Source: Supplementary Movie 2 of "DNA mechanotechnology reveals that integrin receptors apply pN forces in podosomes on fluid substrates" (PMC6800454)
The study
The authors culture mouse NIH 3T3 fibroblasts on supported lipid bilayers, fluid membranes on glass, that carry the integrin ligand cRGD on DNA probes. They study podosomes, adhesions with an actin core surrounded by a ring of adhesion proteins, and the forces on integrins.

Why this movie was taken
It belongs to a test in which the force an integrin can apply is capped. The ligand hangs on a tension gauge tether (TGT), a DNA duplex that ruptures irreversibly above a set force, here 12 pN; a companion movie uses 56 pN. Left panel: RICM (reflection interference contrast), label-free, whose grey levels vary with the distance between cell and surface. Right panel: epifluorescence of the Cy3B dye on the tether; brighter means more probe at that place, darker means less. Tethers can diffuse in the bilayer. One image every 30 s, printed clock 0 to 29.5 min; time since plating is not stated. Scale bar 5 µm.

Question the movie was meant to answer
How do the cell's contact with the bilayer and the distribution of the probe beneath it change over time when integrin force is limited to 12 pN?

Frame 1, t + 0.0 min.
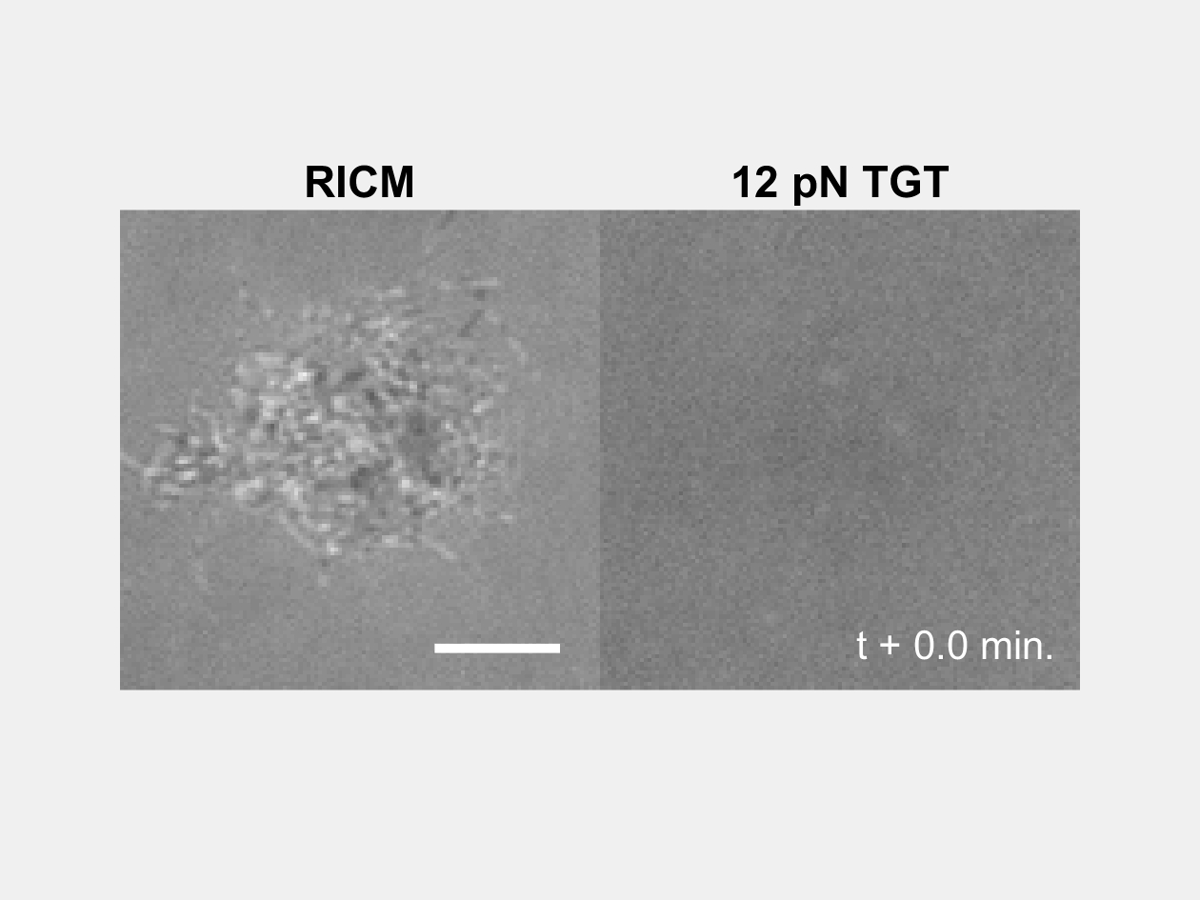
The fibroblast is meeting a fluid membrane through αv-class integrins (probably αvβ3), which bind the cRGD at the end of each DNA tether. On rigid surfaces, integrins recruit talin and other adaptors, actomyosin pulls on them, and the resisting load matures the adhesion. Here a tether can slide sideways, so the bilayer resists sustained lateral pulling poorly. In fibroblasts on similar RGD bilayers, integrins first gather ligand into solid micron-sized clusters; actin then polymerises within a cluster, presses on the membrane as a podosome core and leaves integrins in a ring around it (PMC7070051). The 12 pN duplex tests how much pull that structure needs: an integrin exceeding the limit would shear its tether and lose its grip irreversibly.

At the start, the cell touches the bilayer only loosely and unevenly. Its footprint, roughly 15 µm across with a lobe on one side, is a fine mosaic of light and dark RICM patches, meaning the ventral membrane undulates in height, with a few darker patches that are probably closer contacts. Thin processes, probably filopodia or retraction fibres, reach out at the margin. Integrins have barely begun to gather ligand: two faint tether spots lie beneath the main footprint, with nearly uniform probe elsewhere and no local depletion.

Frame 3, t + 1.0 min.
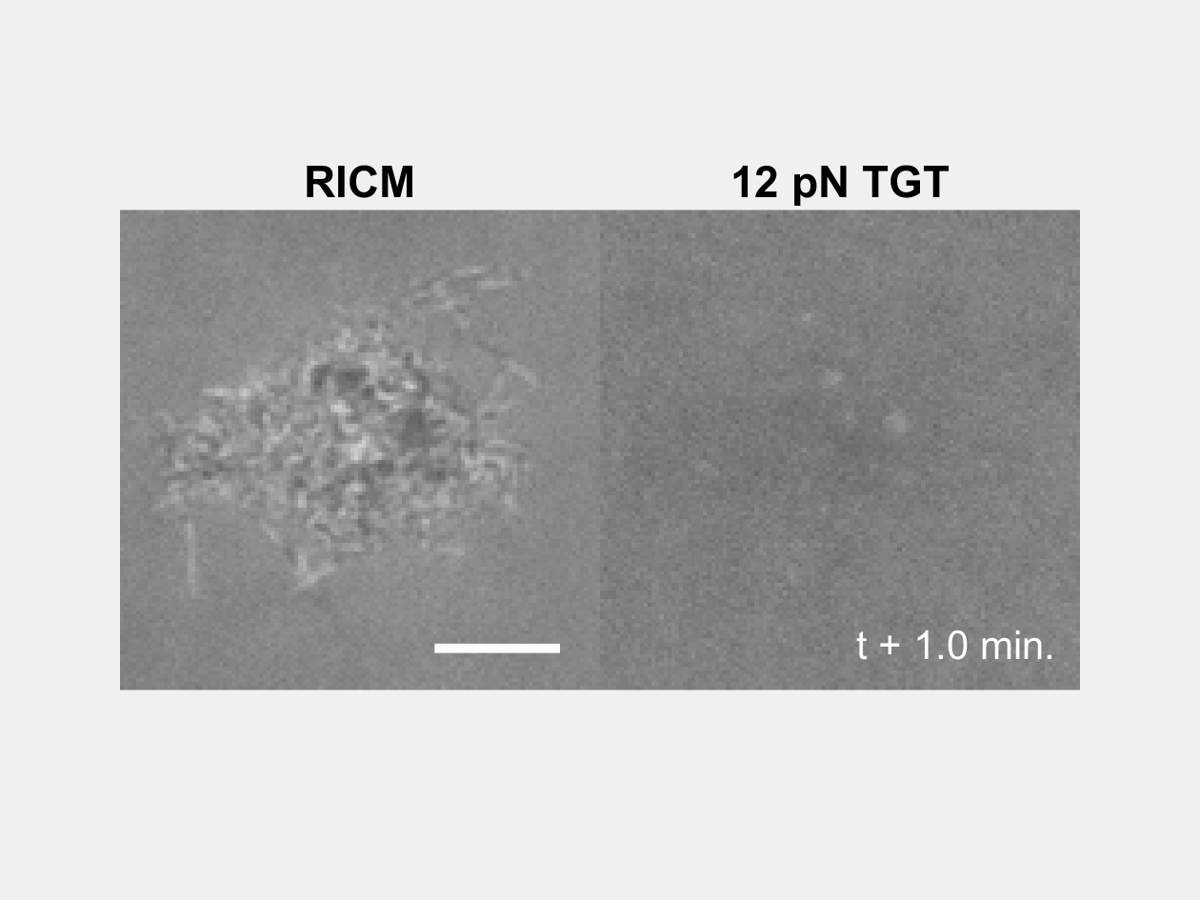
Integrins are concentrating ligand at the few places where the ventral membrane sits close to the bilayer. The two small tether spots present at the start are now clearer, each beneath a dark RICM patch: one patch has persisted, while the other has become distinct over this minute. The larger spot has gained probe, by roughly half; the smaller has mainly sharpened, and a small improvement in focus could do that. A third, weaker spot lies nearer the margin. The likely mechanism is diffusion and capture: tethers drift in, integrins hold them, and the bound pairs pin the membrane down, favouring more binding. At the larger spot capture therefore outpaces any rupture, but the spots do not show how much force integrins apply. They are solid rather than ring-shaped and have no probe-poor centre, so they are nascent clusters, not podosomes.

Elsewhere the membrane's height pattern reshuffles within 30 s, which suggests weak, transient contact. The side lobe has broadened into the main footprint, and thin processes at the margin keep changing position, probably probing the surface.

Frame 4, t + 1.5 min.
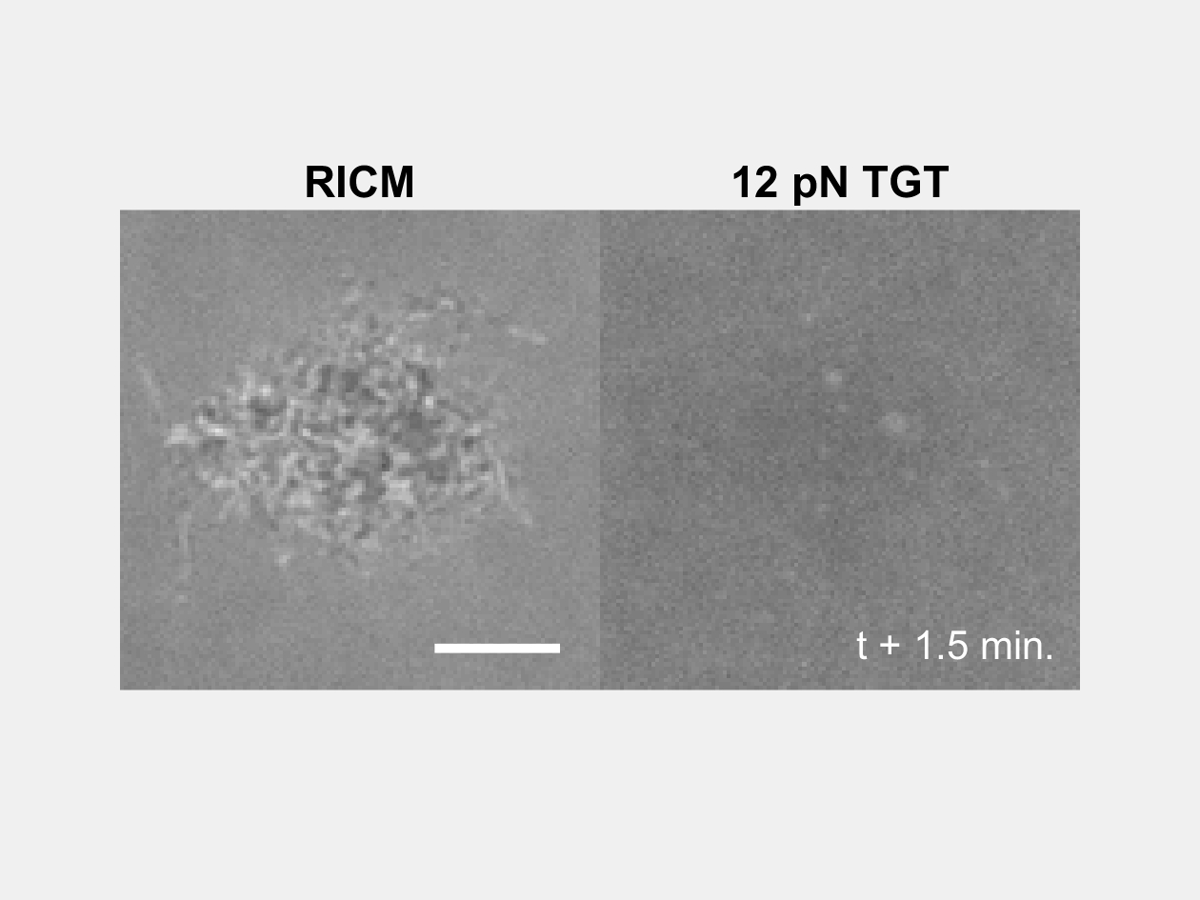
The two integrin clusters are holding while most of the ventral membrane around them keeps fluctuating. Both tether spots remain in place, at similar brightness. Free tethers in a fluid bilayer would probably disperse from a micron-sized spot within seconds, so integrins must be retaining them, either through lasting bonds or by recapturing those that escape. Persistence alone does not show that the pull stays below 12 pN, since fresh tethers could replace ruptured ones.

Beneath the larger spot, the dark RICM patch is also stable, consistent with integrins pinning the membrane there. At the smaller spot the dark patch has become more fragmented although its ligand remains, so contact around that cluster is less settled. A dark patch has also formed toward the side lobe without a clear tether spot: close approach alone does not gather ligand visibly. Neither cluster is a resolved ring, and the marginal processes continue to rearrange with no clear net spreading.

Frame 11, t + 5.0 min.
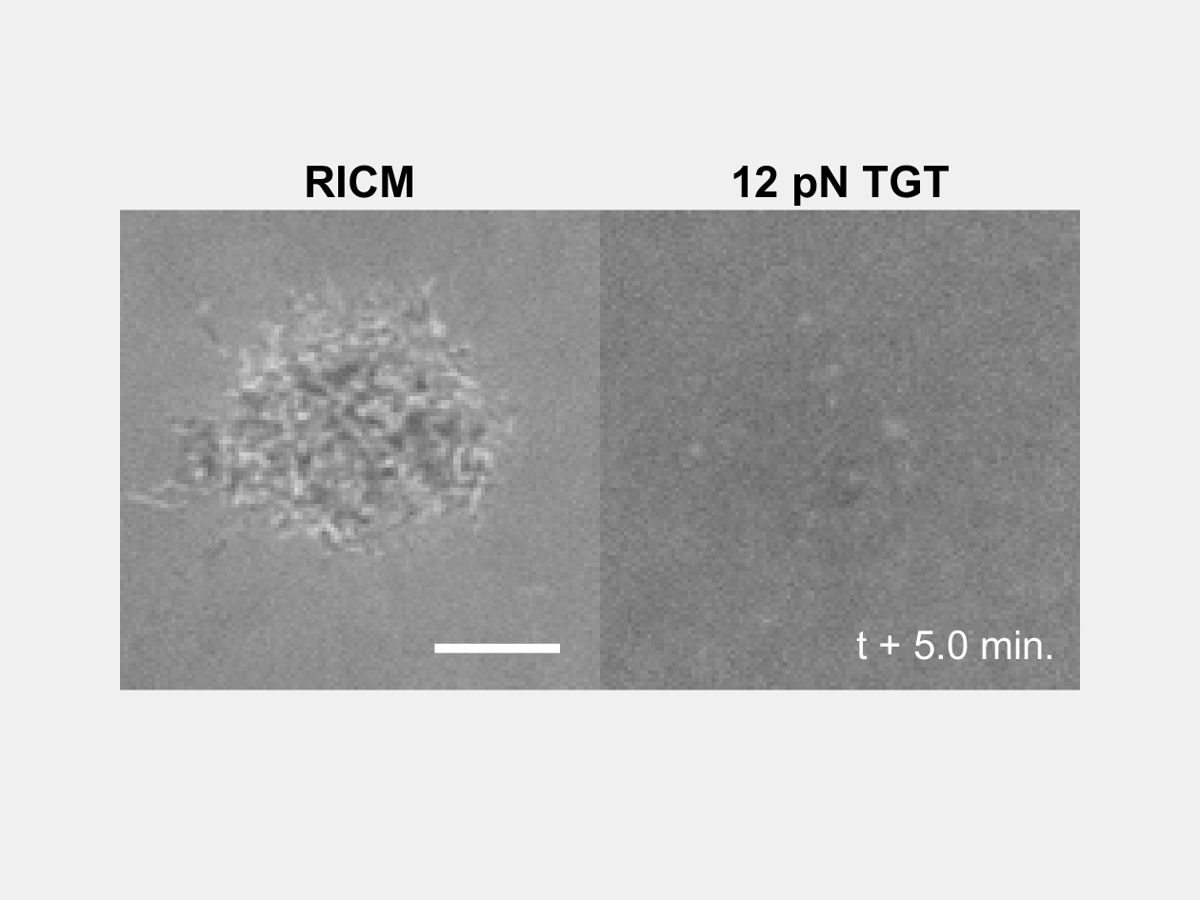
The integrins still hold a few small ligand clusters, and near the middle of the footprint the cell has briefly cleared probe from a discrete spot. At 4.5 min a compact probe-poor spot, about 0.5 by 0.8 µm and roughly 20% dimmer than its surroundings, opened beneath a dark RICM contact; weaker loss had flickered within about 0.5 µm of it since 2.5 min. By 5.0 min much of the probe has returned. On other RGD bilayers an actin core pressing on the membrane depletes RGD below background while the bilayer stays intact (PMC7070051), so this is probably a small podosome core that failed within about a minute. Integrin pulls above 12 pN could also have ruptured tethers there, if the dye leaves with the ruptured strand. Actin is not labelled, so the core is inferred.

The larger tether spot persists beneath its dark contact. The smaller one is fainter and less compact, so its binding and loss are probably near balance. Another weak spot recurs toward the side lobe, suggesting that integrins can start clusters elsewhere but do not readily enlarge them.

The membrane between contacts still fluctuates and the thin processes turn over within about 30 s, so adhesion has not spread.

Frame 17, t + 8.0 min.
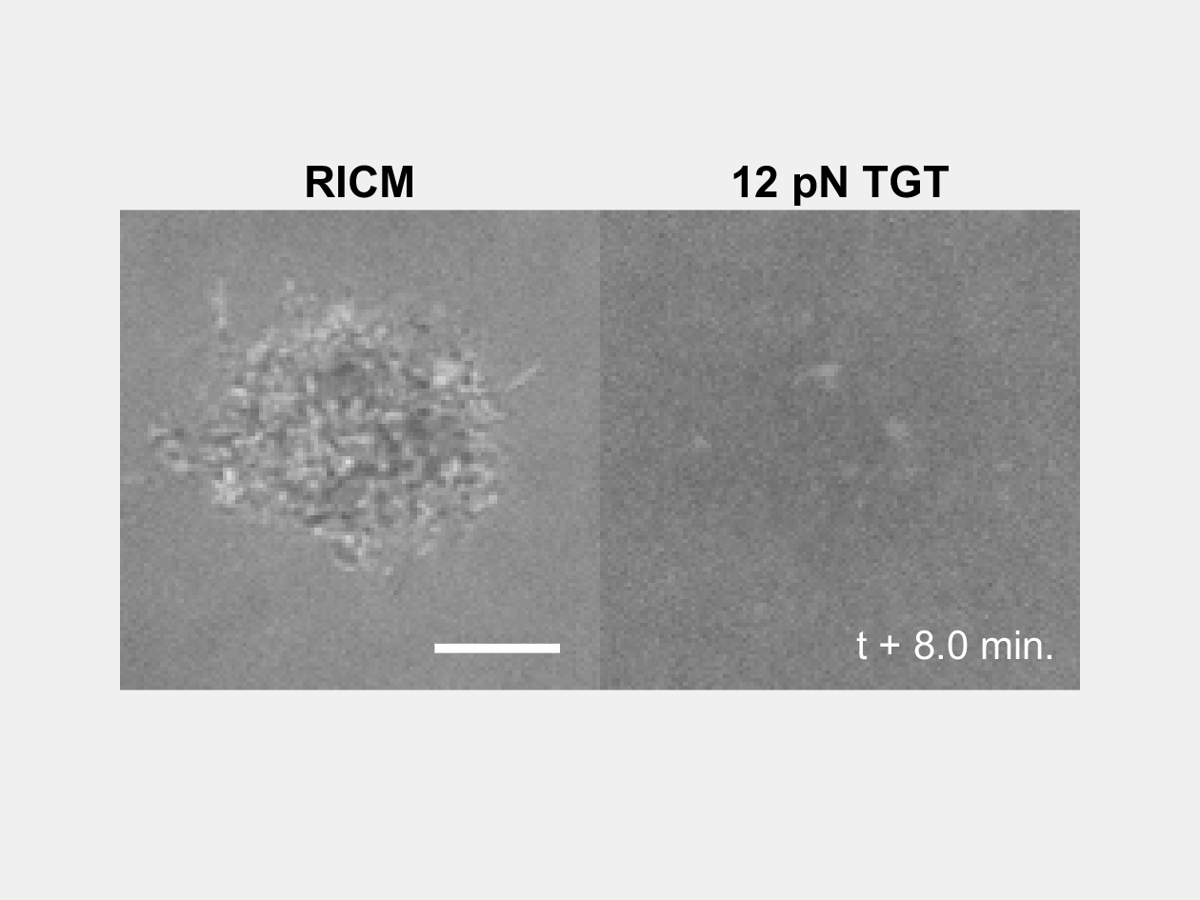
The integrins are rebuilding one of their original clusters. The smaller one, which had faded by 5 min, has regained ligand and now forms an irregular patch about 1.3 µm long, beneath a RICM contact that has become broader and more evenly dark. Ligand capture and close contact are therefore strengthening together here, as expected if bound integrins hold the membrane down and each bond makes the next likelier. It has no probe-poor centre, so it is still a solid ligand cluster rather than a podosome. The larger cluster and the weak one near the side lobe persist without clear growth.

The probe-poor spot of 4.5 min had refilled by 5.5 min and has not returned. That suits a short-lived core, or a brief burst of rupture, followed by diffusion of mobile tethers back into the gap, and it argues against a lasting hole in the bilayer.

From about 6.5 min, rounded bright patches come and go near the margin, possibly small blebs or local membrane lifting where few integrins hold it. The footprint has still not clearly spread.

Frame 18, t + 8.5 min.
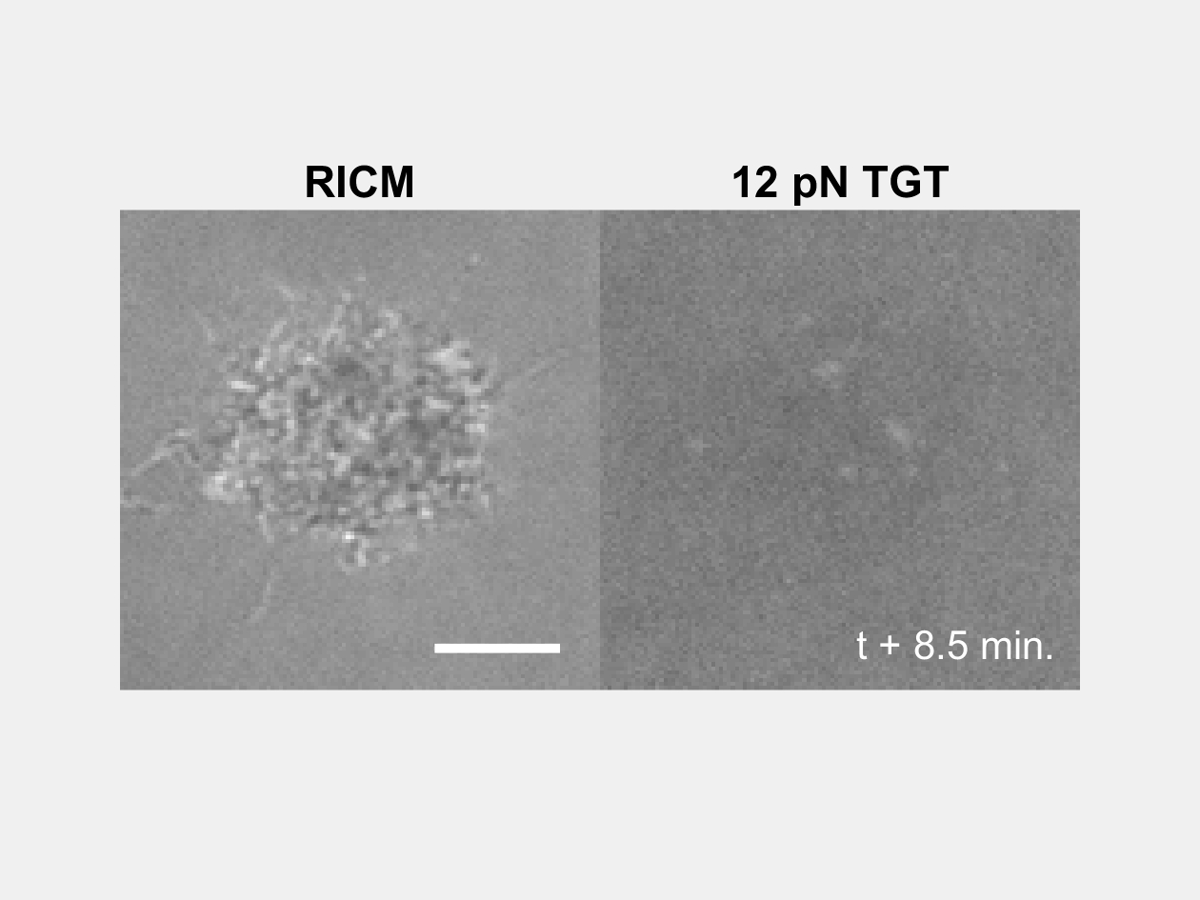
The cell is reaching further across the bilayer with thin processes, while its integrin clusters change shape without maturing. Several processes, probably filopodia, now extend about 3 to 4 µm from the side lobe and the neighbouring margin, where little was visible 30 s ago. They may have grown that fast, at several µm per minute, or existing ones may have dropped close enough to the surface to show in RICM. None has visible tether enrichment along it, so they are not yet gathering detectable ligand.

The cluster nearer the side lobe has lost its faint extension and is slightly more compact, at about 1 µm, and the dark contact above it has shrunk. Binding there therefore fluctuates rather than strengthening steadily. The larger cluster now looks slightly elongated, possibly because integrins and mobile tethers are rearranging together. Neither has a probe-poor centre, so no podosome core is detectable. The main footprint has not clearly spread.

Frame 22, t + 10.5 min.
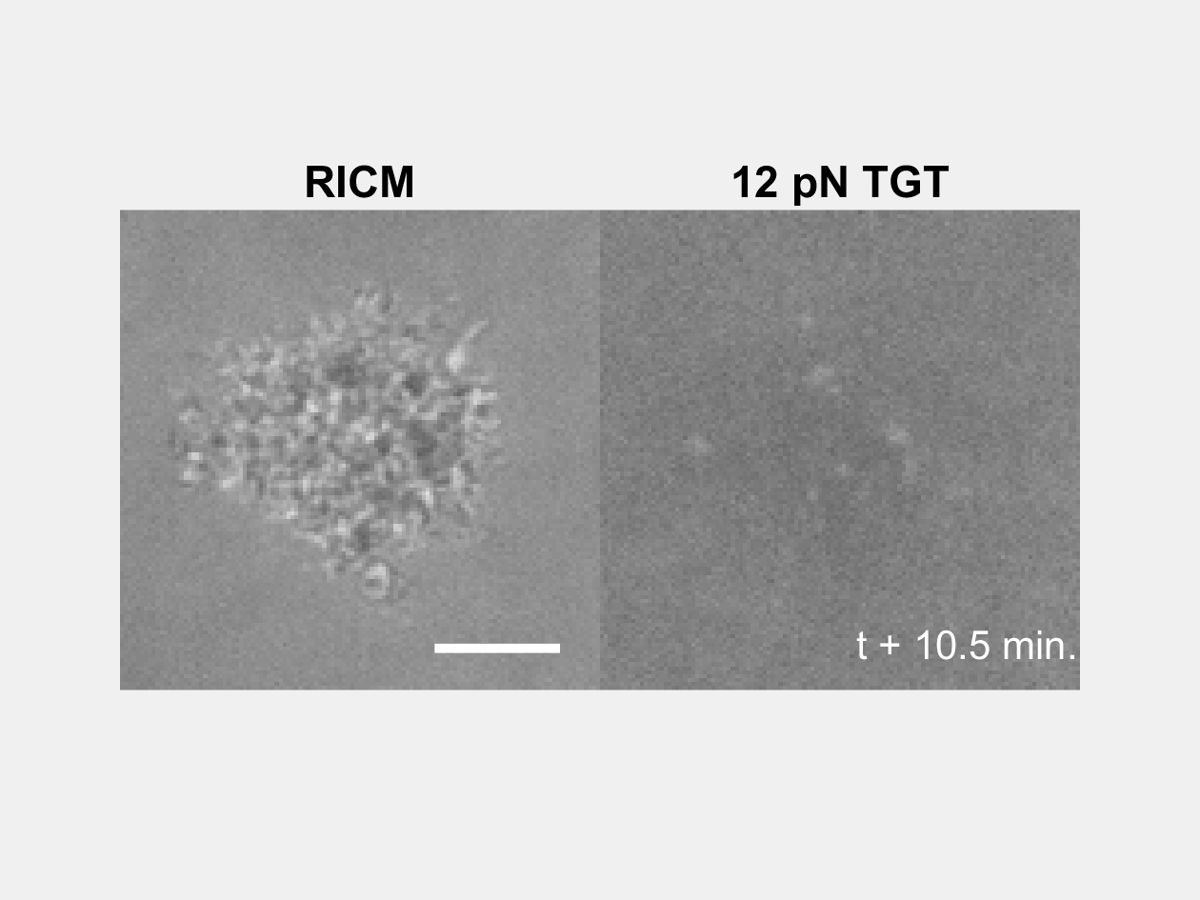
The cell is shifting where its edge contacts the bilayer without building firmer adhesion. The long processes of 8.5 min had largely gone from RICM within a minute, by retraction or by lifting off, so they did not become anchors. By 9.5 min the side lobe's contact had instead pushed outward by about 1 µm and tapered, and a separate bulge then formed at the margin. It is now a rounded, bright-rimmed profile about 1.5 µm wide, probably a bleb where pressure bulges weakly held membrane, although a small ruffle could look similar.

The side lobe's ligand spot is somewhat clearer, so integrins there may be capturing more tether as contact becomes more regular. The two older clusters persist beneath dark contacts. The larger one's contact became broader and more even at 9–10 min, then partly broke up, while its ligand did not grow. A new dark patch between them lacks a spot. No podosome ring or clear rupture-related loss is visible.

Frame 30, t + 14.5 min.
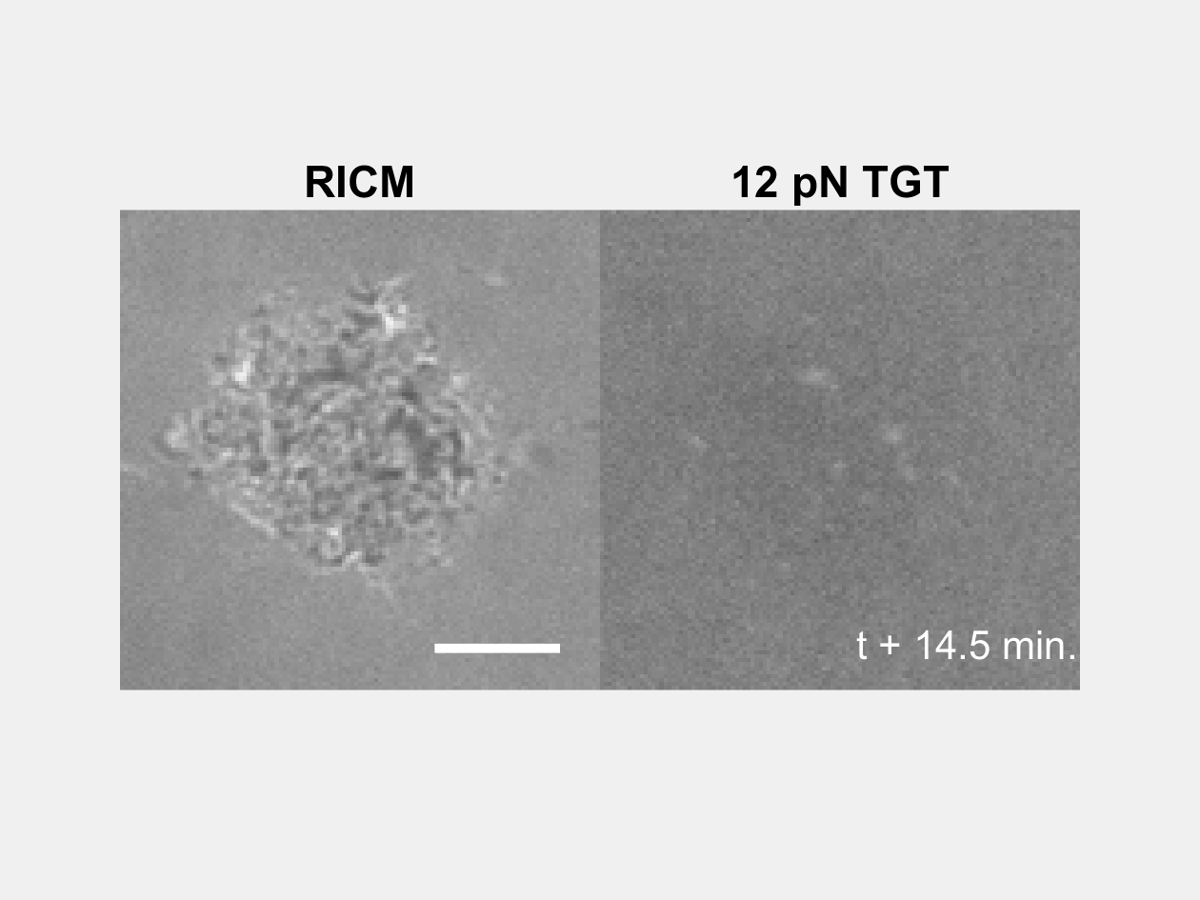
The integrins keep their few ligand clusters in place, but remodel rather than enlarge them. From about 12 min, the cluster nearer the side lobe becomes a short streak, up to about 2 µm long at 13 min and 1.6 µm now, still beneath a dark RICM contact. Bound integrins and sliding tethers may be aligning along a membrane fold or actin bundle. The cluster opposite the side lobe persists, with faint spots nearby, while the side lobe's own spot remains weak. None has a probe-poor centre or ring, so neither a podosome core nor local rupture is detectable.

The ventral membrane now shows more linear folds, including dark, curved close contacts beside the cluster opposite the lobe. Actin reorganisation could shape these, though a small focus change could alter their sharpness. The margin has rounded as the lobe's base filled in, and the footprint has grown modestly, by roughly 10% since about 11 min, so the cell is spreading a little without building larger clusters. The likely bleb shrank and disappeared by 12 min; long processes later appeared on several sides, then mostly left RICM view, again without visible ligand capture.

